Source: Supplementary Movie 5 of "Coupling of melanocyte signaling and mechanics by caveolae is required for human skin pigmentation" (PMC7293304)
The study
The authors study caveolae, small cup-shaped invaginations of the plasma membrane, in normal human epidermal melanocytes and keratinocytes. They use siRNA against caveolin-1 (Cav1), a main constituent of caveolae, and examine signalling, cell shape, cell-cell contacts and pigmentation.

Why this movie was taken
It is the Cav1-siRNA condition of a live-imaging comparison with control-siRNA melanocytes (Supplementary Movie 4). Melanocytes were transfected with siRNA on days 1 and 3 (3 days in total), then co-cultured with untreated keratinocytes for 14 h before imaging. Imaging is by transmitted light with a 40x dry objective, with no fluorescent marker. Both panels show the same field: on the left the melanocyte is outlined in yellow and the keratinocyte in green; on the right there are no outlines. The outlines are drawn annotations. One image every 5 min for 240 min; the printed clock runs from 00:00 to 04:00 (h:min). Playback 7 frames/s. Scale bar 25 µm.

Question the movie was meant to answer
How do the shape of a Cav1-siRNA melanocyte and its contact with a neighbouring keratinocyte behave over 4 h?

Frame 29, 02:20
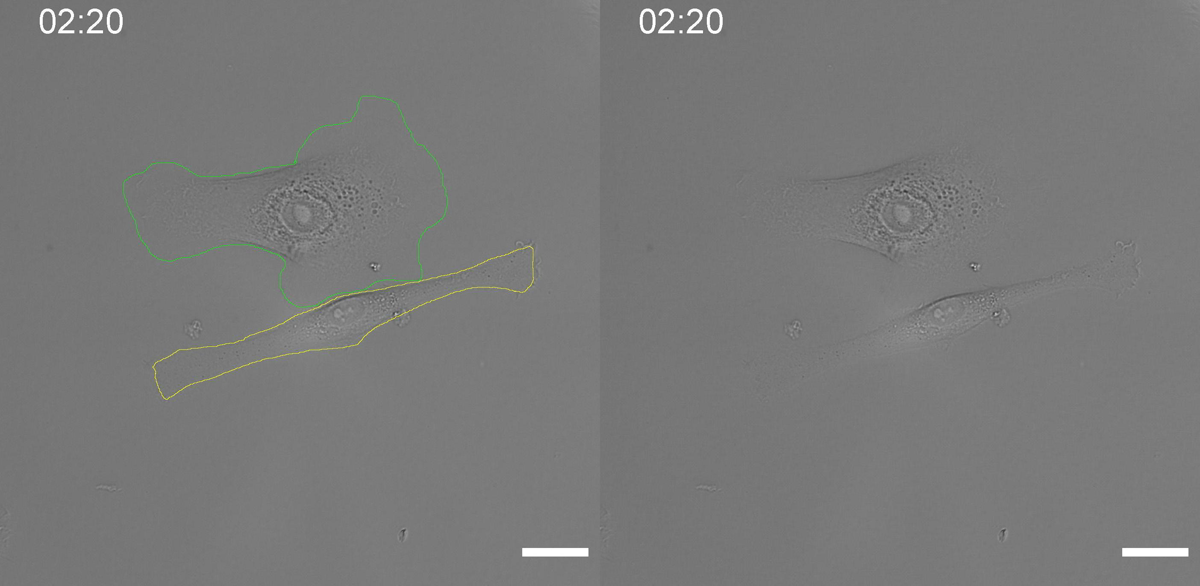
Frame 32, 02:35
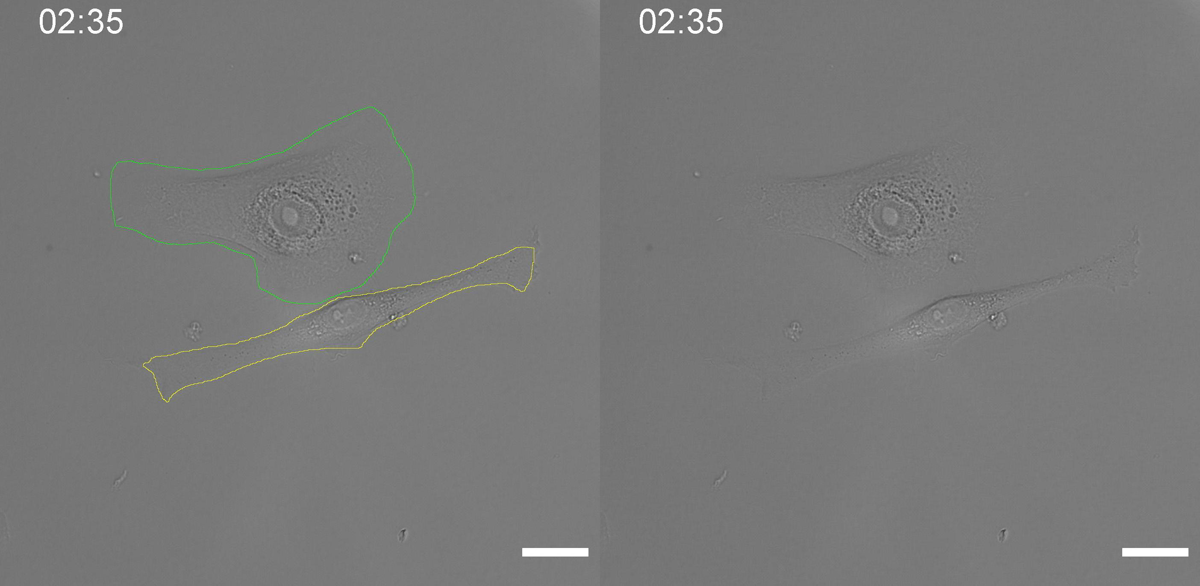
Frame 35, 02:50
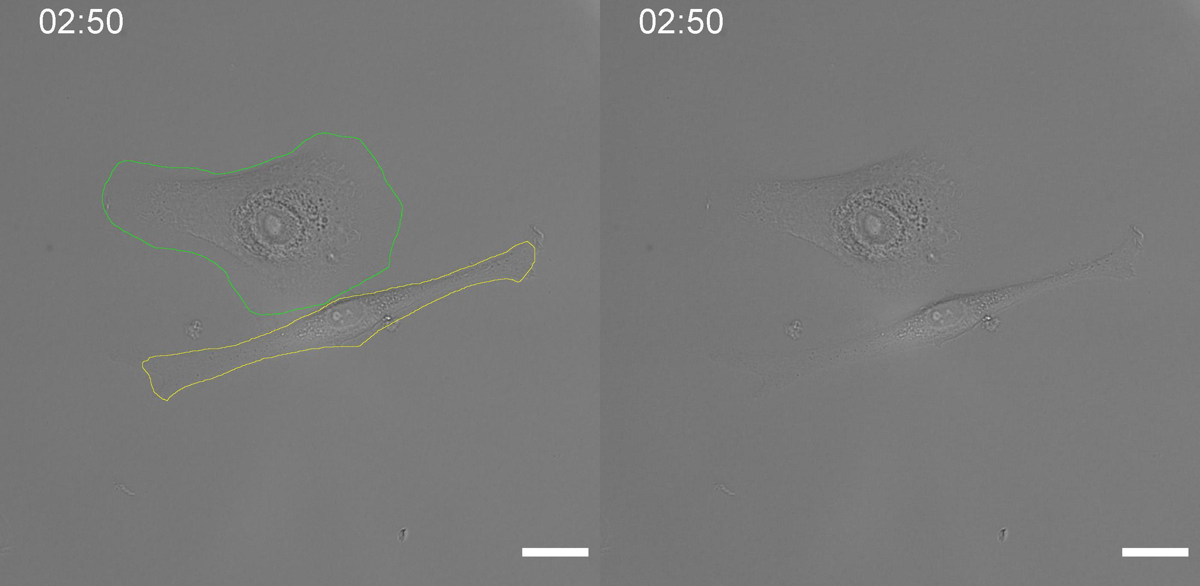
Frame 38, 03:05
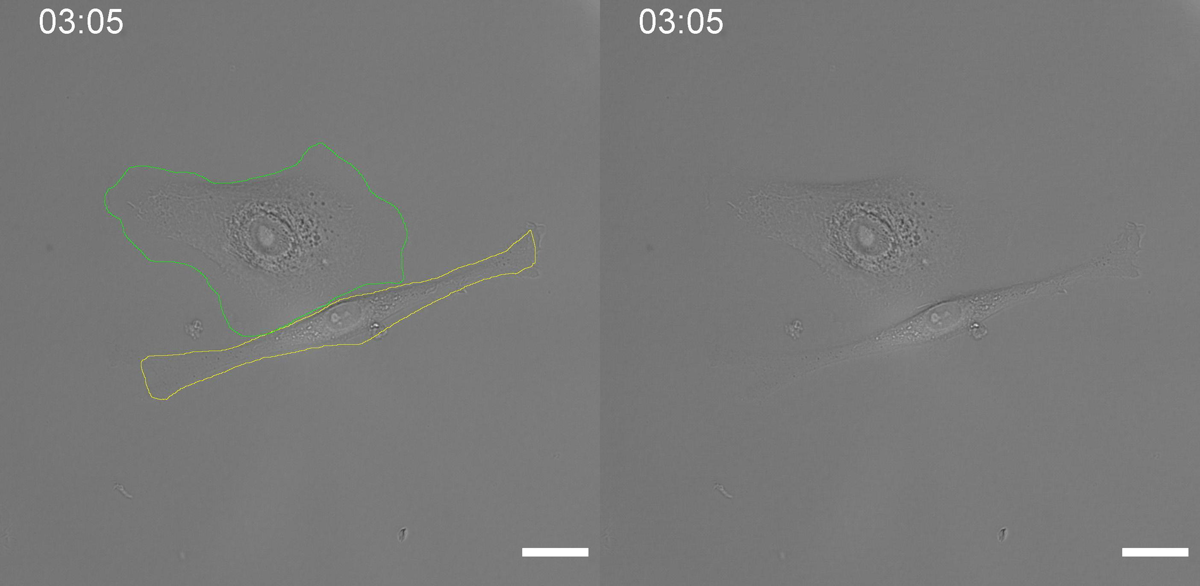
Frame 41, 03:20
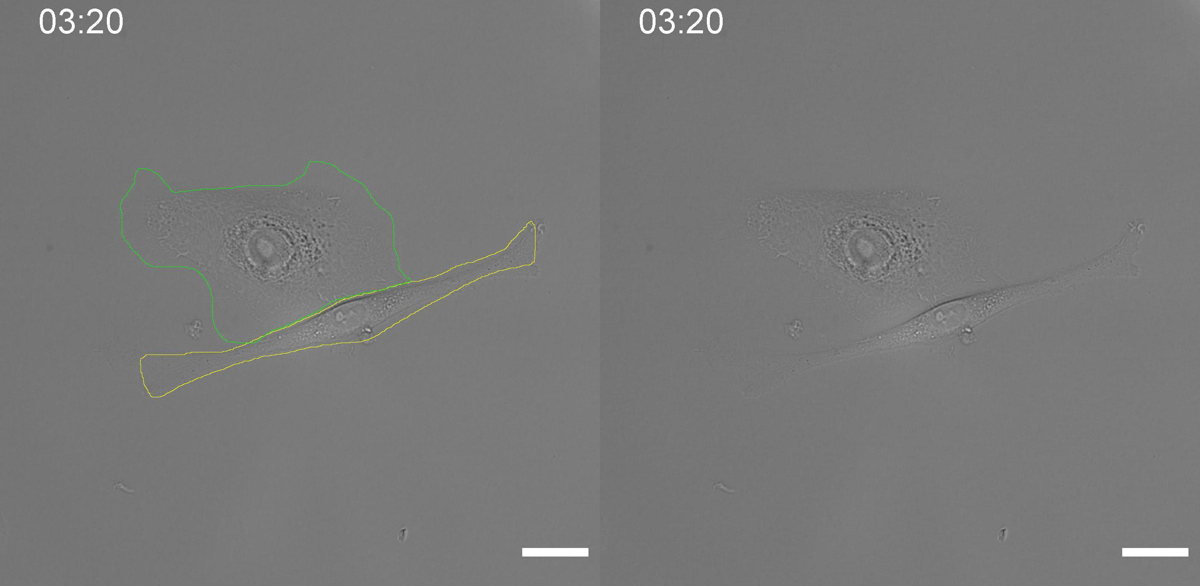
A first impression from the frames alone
Clump passes from the melanocyte's edge to the keratinocyte's perinuclear region and fades: possible uptake. Seen: the clump stays with the melanocyte's shoulder for about 2 h. The keratinocyte's lamella reaches it at about 02:15 and it then moves inward to the granular zone near the nucleus. There it loses contrast and is hard to pick out by about 03:20 to 03:30. The notes discuss surface flow but not this fading. Established: keratinocytes can phagocytose particles and melanocyte-shed pigment packages. Inference: the clump was taken from the neighbour's surface and engulfed, or buried among organelles. Alternatives are ordinary dead-cell debris, a focus change, or transport on the dorsal surface without uptake.

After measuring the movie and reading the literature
Skin cell picks up debris from its neighbour
In one movie, a bright speck about 5 micrometres wide that had ridden on a pigment cell for two hours moved onto a neighbouring skin cell, was carried inward and then faded, but whether the skin cell swallowed it cannot be told from these images.

The tests that would show uptake (z-stacks, membrane or pH label) or the origin of the clump cannot be run on this unlabelled single-plane movie. Everything below rests on one clump, one cell pair, one movie.

For two hours a bright lobed body, about 5 µm wide, rides on the upper flank of the Cav1-depleted melanocyte with steady contrast. The keratinocyte's drawn outline touches it twice. At frames 12-14 nothing is transferred; at frames 25-28 the body leaves the melanocyte and is soon well inside the keratinocyte outline. So contact alone is not enough: 1 of 2 contacts. It then travels inward at about 1 µm/min, slowing to about 0.5, from 40 to 24 µm from the keratinocyte nucleus centre, and stays near 23-24 µm before about 21 µm. That is the rim of the granular zone rather than against the nucleus.

Fading begins 20-25 minutes after the outline encloses it. Contrast falls to 0.61 of its earlier value, while three comparators in the same frames do not fade (ratios 1.13, 1.01 and 0.996). A whole-field focus change is therefore not the sole cause. Small shifts are not excluded: sharpness around both nuclei varies in these frames.

Is it swallowed? For: it kept near-full contrast on the thin lamella first, then lost its dark rims and left one bright dot, with rising skew that artificial blur does not copy. Against: skew drops again at frames 37-38, a blur under one pixel matches the loss in size, real defocus differs from Gaussian blur, and a particle riding up a thickening cell could leave focus. A lump near the same nucleus at frames 3-14 has similarly low contrast and can be read either way. A second debris cluster, overrun at frames 47-49, moved but did not fade; the movie ends too soon to judge. Uptake stays at about 50%, untested.

The cargo is most simply culture debris: it is refractile rather than dark, present from the first frame, and a similar cluster settles from the medium at frame 22. No Cav1 comparison is possible: 0 of 3 other movies showed such an event, but they lack suitable debris in sampled frames.

The paper does not report it in the searched text, Figs 3-4, Supplementary Fig. 3 or the peer review file. The nearest opened paper shows fibroblasts engulfing melanosome clusters live; keratinocyte uptake of melanosomes, vesicles and beads is in print. This is one modest instance of a known behaviour.

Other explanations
1) Transport on the dorsal surface without uptake, fading because the particle rises with the thickening cell: about 40%. For: ordinary flow speed (established knowledge); tiny blur suffices; focus proxies on the two nuclei shift slightly. Against: skew change to f36, which is not decisive.
2) Break-up or flattening with a piece lost: about 10%; a faint fragment trails at f32-33.
3) Whole-field focus change as the sole cause: <5%; three comparators hold contrast (1.13, 1.01, 0.996), though the rise in one and the nucleus-sharpness changes mean small focus or height shifts are not zero.
(Uptake about 50%, rivals 1-3 as alternatives for the fading.)
4) Chance detachment rather than capture: about 10%; the f12-14 contact without transfer speaks for this or for weak adhesion then, while directed inward travel speaks against.
5) Cargo is a melanocyte pigment or membrane package: about 15-20%; refractile rather than dark, present at frame 1, no budding seen.
6) Effect of Cav1 loss: untested, n = 1, untreated keratinocyte.

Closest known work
Nearest opened: PMC7461560 (opened), time-lapse of human dermal fibroblasts moving to and engulfing secreted melanosome clusters, with actin dependence tested. Same: a skin cell collects a multi-particle cluster live. Differs: fibroblast, purified identified cargo, uptake tested. PMC3425493 (opened): live melanosome transfer in human melanocyte-keratinocyte co-culture via filopodia, rare; its reference list includes 'Keratinocytes in culture accumulate phagocytosed melanosomes in the perinuclear area' (Ando 2009, not opened). PMC5133614 (opened): melanocyte vesicles engulfed by chick keratinocytes, live. PMC6193413 (opened): keratinocytes take up 0.5 and 1 µm beads; 1 µm beads less well, so 4.6 µm is much larger than those tested there. PMC3485219 (opened): passage returned not informative on transport. PMC2518865 (abstract only): retrograde surface transport along actin-rich protrusions. Left as new: only one unlabelled instance of a particle moving from a melanocyte's surface to a keratinocyte.

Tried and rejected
Whole-field focus, drift, repeated frames as sole cause: rejected. 'Transfers whenever reached': rejected, no transfer at frames 12-14. Blur test: size of loss reproduced, shape not up to f36, inconclusive at f37-38. Lamella patch tracking f28-33: inconsistent vectors; f34-37 agrees to 1-5 px per step. Settled debris as a second capture: moves from f43, when the melanocyte edge is also near, so ambiguous; no fading, follow-up too short. Control repeat: none in sampled frames.

